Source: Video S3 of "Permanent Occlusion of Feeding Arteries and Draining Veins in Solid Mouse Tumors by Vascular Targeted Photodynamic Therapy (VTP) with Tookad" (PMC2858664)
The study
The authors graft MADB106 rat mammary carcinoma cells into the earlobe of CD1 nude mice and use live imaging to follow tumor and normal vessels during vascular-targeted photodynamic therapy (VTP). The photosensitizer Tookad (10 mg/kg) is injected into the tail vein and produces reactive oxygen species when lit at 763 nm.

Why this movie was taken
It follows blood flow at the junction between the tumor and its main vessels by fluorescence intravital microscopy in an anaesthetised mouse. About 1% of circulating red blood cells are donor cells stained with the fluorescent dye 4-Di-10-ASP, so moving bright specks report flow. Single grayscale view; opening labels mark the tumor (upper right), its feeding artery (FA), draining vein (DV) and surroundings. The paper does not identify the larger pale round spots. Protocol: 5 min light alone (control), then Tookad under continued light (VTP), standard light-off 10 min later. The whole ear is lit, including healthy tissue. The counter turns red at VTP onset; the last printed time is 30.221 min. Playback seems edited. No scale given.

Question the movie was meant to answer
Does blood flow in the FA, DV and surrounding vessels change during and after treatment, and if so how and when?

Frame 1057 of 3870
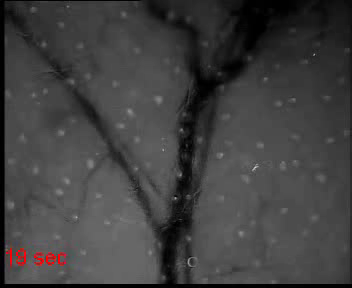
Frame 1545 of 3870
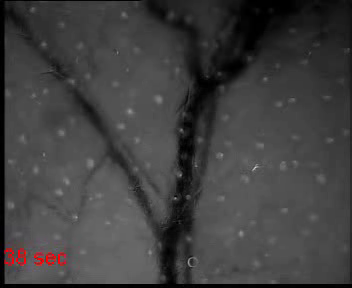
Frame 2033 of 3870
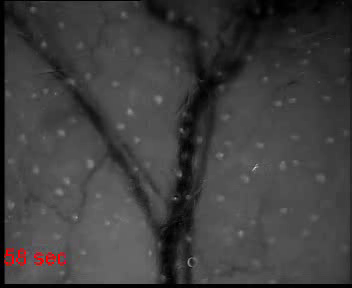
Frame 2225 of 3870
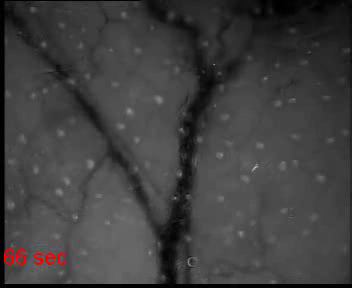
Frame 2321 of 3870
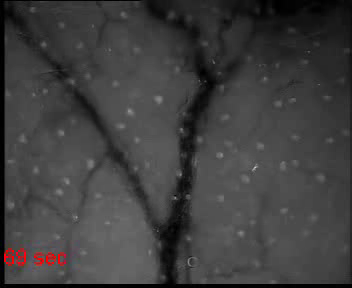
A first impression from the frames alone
Two-step arterial response: closure, full reopening with possible overshoot, then lasting closure, in step in two arteries. Seen: both vessels fade from about 23 sec and are nearly lost by 28-30 sec. They refill by about 41 sec, with the companion more distinct than before treatment, then fade together again from 57 sec and are gone by about 66 sec. Established: vascular smooth muscle can oscillate, and oxidants can both constrict and relax vessels. Inference: treatment may first destabilise tone and then lock the arteries shut. The synchrony points to a shared smooth-muscle or upstream trigger rather than two local plugs. One cycle cannot separate this from spontaneous vasomotion.

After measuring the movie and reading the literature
One ear's arteries fade, refill, then fade again
In one mouse, the tumor's artery, a small neighbouring vessel and the upstream artery lost about 37 to 53% of their darkness half a minute into treatment, refilled and then faded again, but two other recordings of tumor arteries do not show this cycle and its cause is untested.

The tests that would fix a cause are missing: no longer light-only or drug-only record of these vessels, no platelet label, no flow speed and no resolved lumen width. What can be claimed is a darkness cycle in one animal.

It is real. Against adjacent tissue, the feeding artery's optical density fell from 0.515±0.015 in light control to 0.243 at about 28-31 s, rose to 0.593 near 50 s, and fell to 0.10 by 67 s and 0.03 at 120 s. The slender companion went 0.164, 0.103, 0.235, 0.080. The artery entering at the lower edge went 0.72, 0.43, 0.80, 0.53. So three of three arterial vessels dipped, while neither of two veins did. Sharpness and position were stable.

The first reading needs narrowing. The first event is a partial fade, not closure. Overshoot depends on the measure: Gaussian fits put the refill slightly below light control in all three vessels and do not reproduce the artery's dip, because fitted width drifts. Raw profiles and ratio maps do show the dip. Narrowing itself was not resolved. The two vessels are not strictly in step: the companion trails by about 1 s in the dip and 2.5 s in the final fade. The feeding artery leads both others in that fade, but the order of the other two is contradictory.

A near-simultaneous dip along the arterial tree, with steady veins, suggests shared tone or inflow rather than local plugs. That is inference; fewer red cells in an unchanged lumen would look alike.

Repeatability counts against a general claim: 0 of 2 other movies showing a feeding artery in the first minute have the cycle. The clot movie shows one dilatation and one fade to 59 s; the angiography movie shows later narrowing, with poor early measurements. Light-scattering imaging shows tumor perfusion falling to about 0.8 and large vessels rebounding to about 1.2-1.4 of baseline before the drug label, and the printed light control here is only about 19 s. A spontaneous swing therefore stays a leading rival, although such oscillations were less frequent in anaesthetised mouse ears.

The paper reports dilatation, then collapse near 63 s. Its mean volume is still about 140-160% when this artery is faintest, and its intermittent flow comes after the first minute. Other photodynamic studies describe constriction, over longer times.

Verdict: the final fade is known. New is one partial dip and refill, shared by three connected or neighbouring arteries in one mouse, cause untested.

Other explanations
Probabilities for the first dip; they overlap.
1. Spontaneous vasomotion or systemic pressure swing (about 40%). For: one cycle, short control, S1 swing before Tookad, upstream vessel involved, no repeat in S4 or S5. Against: FA steady over 19 s of light control; oscillations were less frequent under anaesthesia in mouse ear arterioles (1 of 7 or 14%, versus 71%).
2. Injection or handling (about 15%). For: tail-vein dose at VTP onset. Against: dip about 20 s later, and haemodilution should lighten the draining vein, which did not change.
3. Local clots clearing and re-forming (about 10%). For: S5 shows clots at branch points from about 17-25 s. Against: whole-length dip including the upstream artery. Platelets were not labelled in S3, so not tested.
4. Fewer red cells in an unchanged lumen (about 30%, overlaps 1-2). For: OD fell with no resolved narrowing. Against: nothing decisive.
5. Focus, drift, exposure or codec artefact (under 3%). Against: flat sharpness, 0.1 px drift, stable veins.

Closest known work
Nearest opened: PMC2858664 (the source). Same: FA dilatation, collapse at about 63 s, later intermittent flow. Left as new: one early partial dip before the refill, shared with a companion and the upstream artery, in one animal.
PMC4188025 (opened in passages): regular, irregular and isolated constrictions in ear arterioles of conscious mice, less frequent under anaesthesia; same organ, no phototherapy, mostly faster.
PMC7019176 (opened in passages): photodynamic therapy constricts larger normal arterioles and venules; stronger constriction in one animal had reversed by 48 h; not a one-minute cycle.
PMC2033946 (not opened, truncated abstract): ALA therapy, cremaster vessel diameters every 10 min; too slow for a 40 s cycle.
PMC7353010 (not opened, abstract opening): blood flow monitoring during photodynamic therapy.

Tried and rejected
Gaussian width and amplitude fits: unstable, gave widening in the dip, no FA amplitude dip and no overshoot; reported as evidence against narrowing and overshoot. Final-fade order FA -> companion -> upstream: withdrawn, because pairwise lags conflict (63, 98 and +14 frames); only FA leading both is kept. Wave along FA: half-times within about one or two 35-frame bins, no clear order. S4 automatic width failed in the first 25 frames. Red-cell speed not tracked: only every seventh frame was kept. S1 values are colour-map sums from mixed vessels, not calibrated perfusion.

